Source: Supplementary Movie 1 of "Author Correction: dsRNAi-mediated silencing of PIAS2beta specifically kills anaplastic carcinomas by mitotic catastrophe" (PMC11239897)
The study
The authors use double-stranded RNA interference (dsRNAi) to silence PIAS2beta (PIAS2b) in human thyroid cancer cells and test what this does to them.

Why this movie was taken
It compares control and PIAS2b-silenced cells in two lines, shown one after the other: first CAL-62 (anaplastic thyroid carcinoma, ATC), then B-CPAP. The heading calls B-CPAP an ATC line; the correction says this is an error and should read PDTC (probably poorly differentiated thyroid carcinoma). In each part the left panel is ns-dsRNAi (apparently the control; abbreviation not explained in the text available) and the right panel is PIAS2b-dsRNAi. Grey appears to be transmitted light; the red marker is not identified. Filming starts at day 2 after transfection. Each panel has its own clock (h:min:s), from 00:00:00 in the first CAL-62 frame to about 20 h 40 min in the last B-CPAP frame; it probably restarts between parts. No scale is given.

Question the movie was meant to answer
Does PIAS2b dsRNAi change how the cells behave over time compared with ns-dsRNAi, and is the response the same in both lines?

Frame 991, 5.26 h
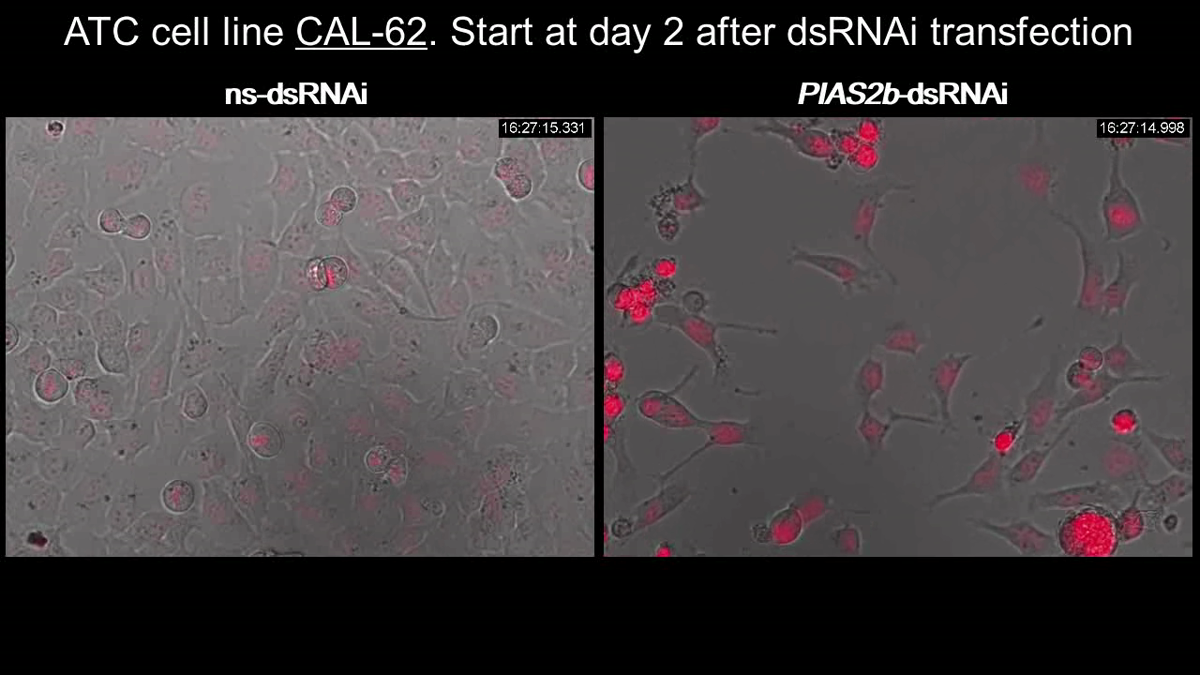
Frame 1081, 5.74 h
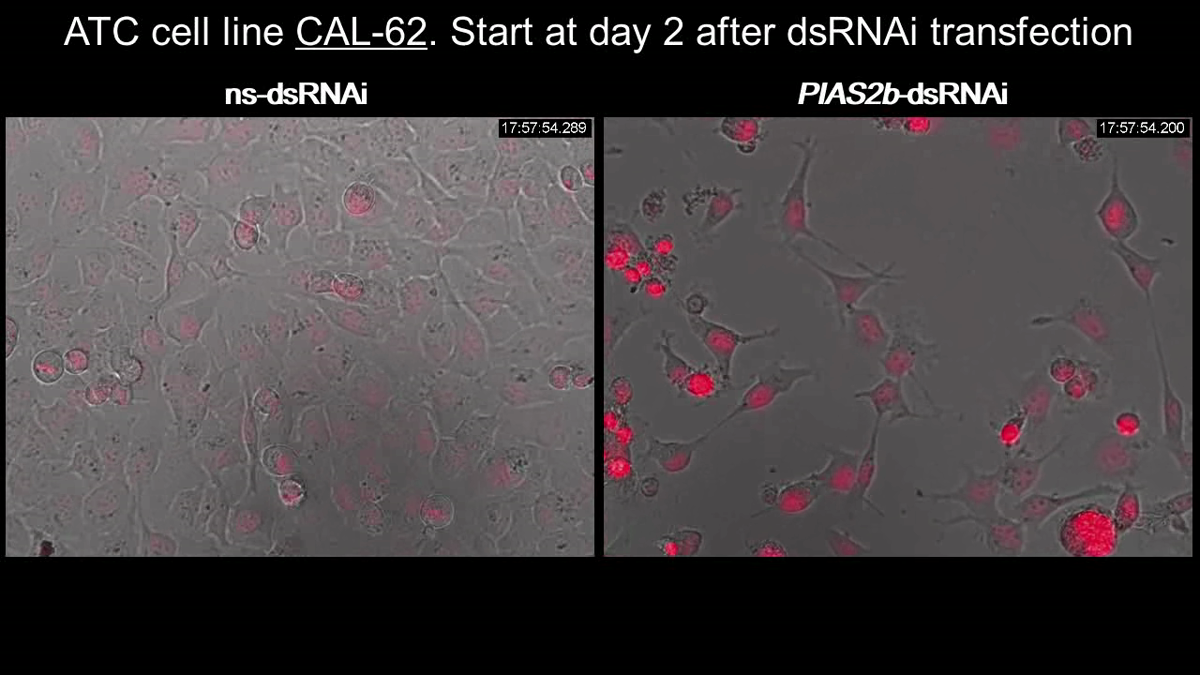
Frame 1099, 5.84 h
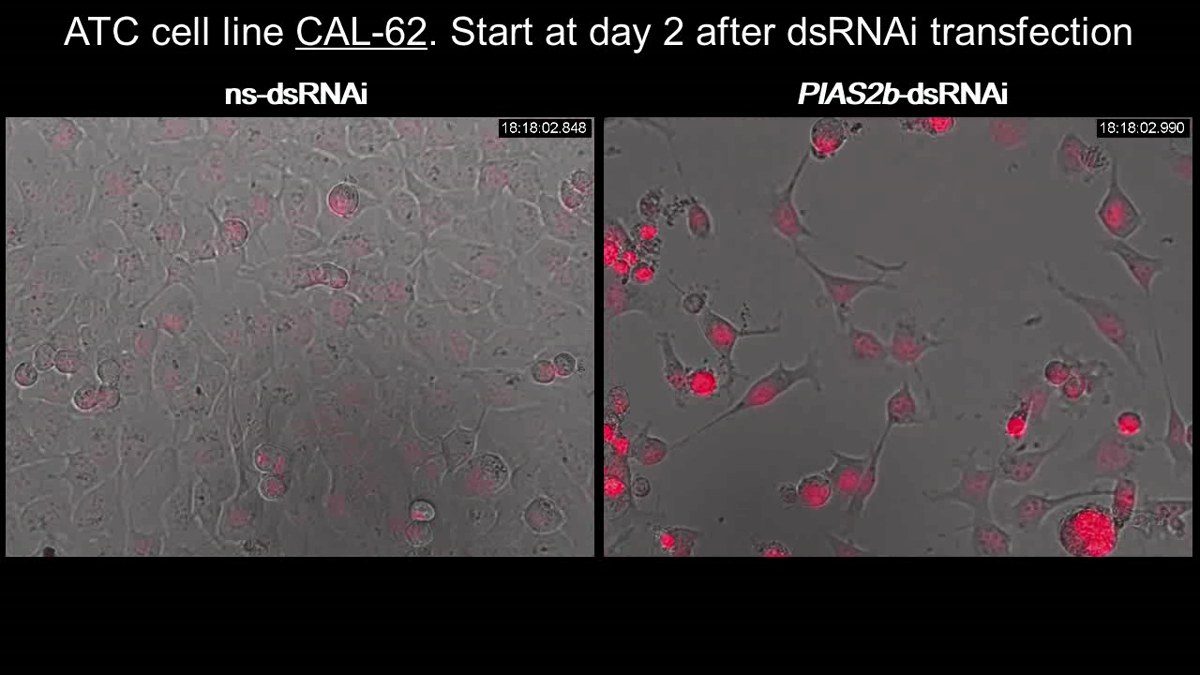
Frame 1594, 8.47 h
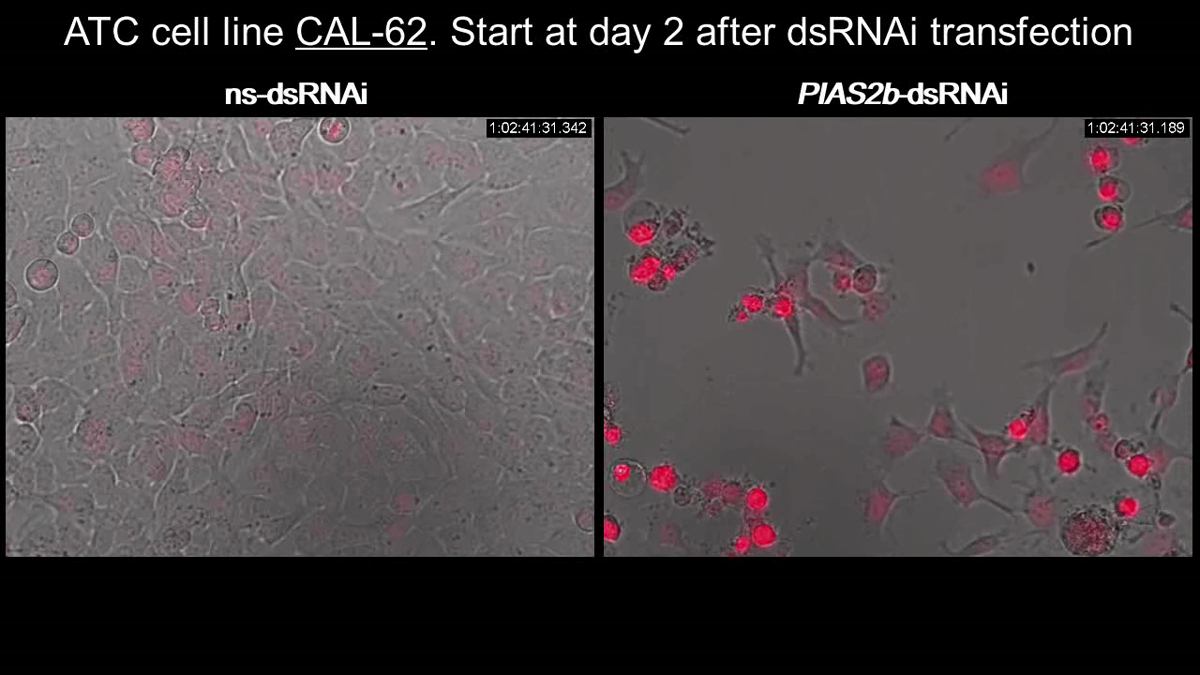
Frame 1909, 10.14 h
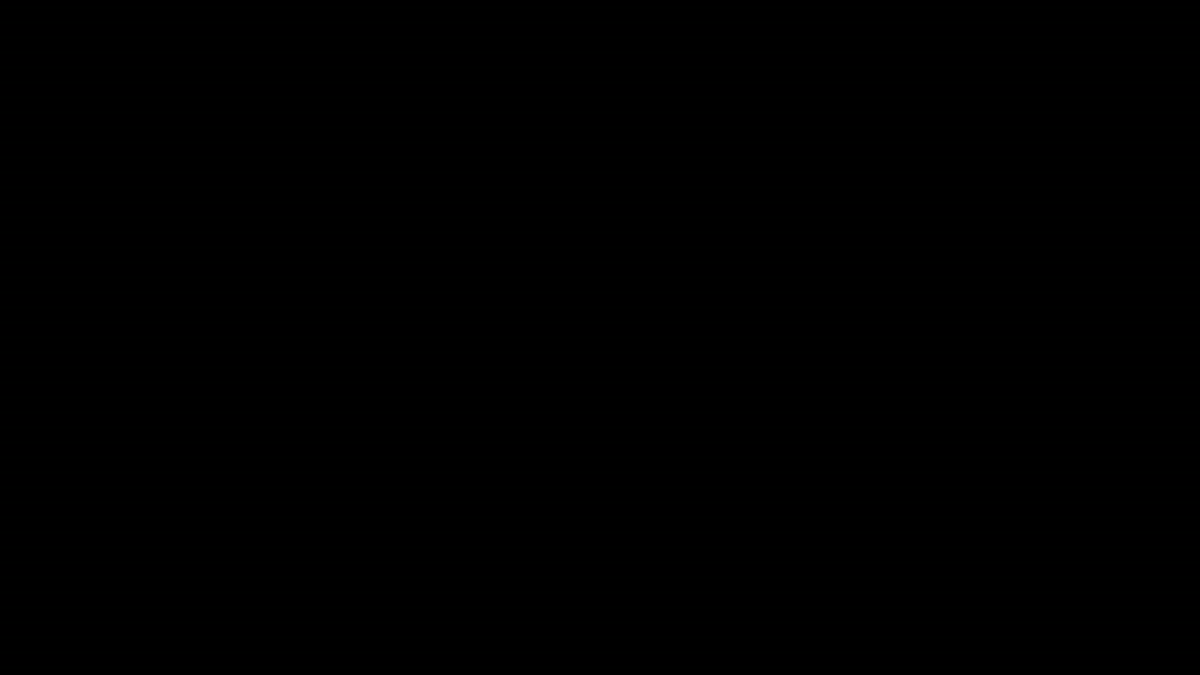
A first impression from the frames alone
Both daughters of a completed silenced division die together within about 100 min. Seen (Note 5): a silenced cell holds a plate and divides by 20 h 09 min. Both daughters bleb together at 21 h 09 min and are compact and bright by 21 h 49 min, without respreading. Compact bodies persist in a stack near the upper edge. Inference: matched timing suggests that sisters inherit a shared lethal state, such as chromosome damage, death-protein level or silencing dose. A local cue, or shared failure to re-adhere, could also explain it. Another silenced division appears to lose only one daughter, so the fate is not always symmetric.

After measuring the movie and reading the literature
Two newborn sister cells die together
In 1 of 17 divisions followed among gene-silenced thyroid cancer cells, both touching daughters began to bleb within the same 10-minute frame about an hour after splitting and then shrank together; the cause, and any link to the silencing, is untested.

What could not be shown comes first. Only one division in the silenced panel clearly lost both daughters together, so no sister-versus-neighbour correlation can be computed. There is no marker for a bridge, caspases or damage. A control count was run and does not establish a difference: clear paired death in 1 of 17 silenced divisions and 0 of 12 control divisions.

What is seen is solid. A PIAS2b-silenced CAL-62 cell rounds up at about 19:18, forms a somewhat ragged plate and has cleaved by 20:09. Its daughters stay round and in contact. Neither blebs at 20:59; both do at 21:09. Their DNA signal then climbs in parallel and levels off by about 21:49-22:04. They never recover. Death therefore begins 50-71 minutes after cleavage, with less than one frame interval between sisters.

Two supporting points fail. The later stack of compact bodies mixes the pair with an upper cell and a lower neighbour that died separately, hours later. And remaining round is uninformative, because living pairs in both panels were just as round 40-60 minutes after division.

Most other silenced divisions tell a different story: of 16, 13 showed no paired death in the interval followed, one gave a flat and a round daughter, one pair came back together, and one probably lost both daughters 30-60 minutes apart.

Chance synchrony of two named cells looks unlikely given roughly 0.6 net new bright bodies per hour, but the pair was picked for being striking and deaths cluster, with unrelated cells dying near-simultaneously at about 22:30. I favour a link through the shared division, at about 60%. An inherited state, damage made in that mitosis, and cytoplasm still shared before abscission (possible at one hour from general knowledge, not visible here) cannot be ranked. Nearby contact is weaker, since adjoining cells were alive at that moment.

The source text places death at prophase, and elsewhere says cells tried to complete mitosis and returned to interphase or died. Fig. 4 and the supplements could not be opened, so I cannot say they omit this. Correlated sister death is well documented under cisplatin (PMC6299096) and vincristine (PMC6303304). This is a single example of a known phenomenon in one field of one cell line. A by-product, also limited to this field, is that silenced CAL-62 cells often divide and give living daughters.

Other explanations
1. Local cue or contact: for, an upper and a lower neighbour later join the dead stack, and debris sits just above beforehand; against, they died about 1.3-3.8 h later and nearest cells were alive at 21:09. About 18%.
2. Chance coincidence picked by eye from a field with many deaths: about 12%.
3. Failure to re-adhere: against, other pairs are equally round at 60 min and then spread. About 5%.
4. Artefact, or viable but loose daughters: rejected; repeats only duplicate every third stored frame, no saturation, persistent compact bodies with debris. Residual about 5% for other causes.
Separately, whether PIAS2b silencing caused this event is open: control 0 of 12 is compatible with the same rate, and light or dye stress cannot be excluded.

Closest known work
Nearest, opened (passages): PMC6299096, HCT116 with cisplatin; apoptosis-time correlation about 0.64 in 93 sister pairs, same fate about 80% of the time, not explained by proximity. Same: sisters tend to die alike. Differs: drug, cells, real statistics. Left as new here: only one example in PIAS2b-silenced CAL-62 with onset under 10 min apart about an hour after cleavage.
PMC6303304 (opened passages): leukaemia cells with vincristine, sister time-to-death r=0.54, unrelated r=0.05.
PMC12469175 (opened passages): lineage fate correlations under cisplatin.
PMC11735404 (opened passages): death during or after division following DNA breaks; returned passages do not treat paired sisters.
PMC6932922 (abstract only): yeast Top2 mitotic catastrophe, paired daughters decline uncoordinatedly; contrasting.
PMC11094195 (opened): same experiment, death placed at prophase.

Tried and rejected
Enrichment over control: 0 of 12 control against 1 of 17 silenced, not significant. One control pair (N11) appears to come back together after splitting, so daughter re-merging is not specific to silencing. Artefacts: duplicates and saturation excluded. Top-edge bright pair at about 07:23: one cell lies off the frame, unusable. Bottom- and left-edge clusters: fragments of one dying cell or unrelated bodies. Bright-body threshold in control falls to zero, but red there also dims, so it is not proof of no death. B-CPAP daughter fates not surveyed.

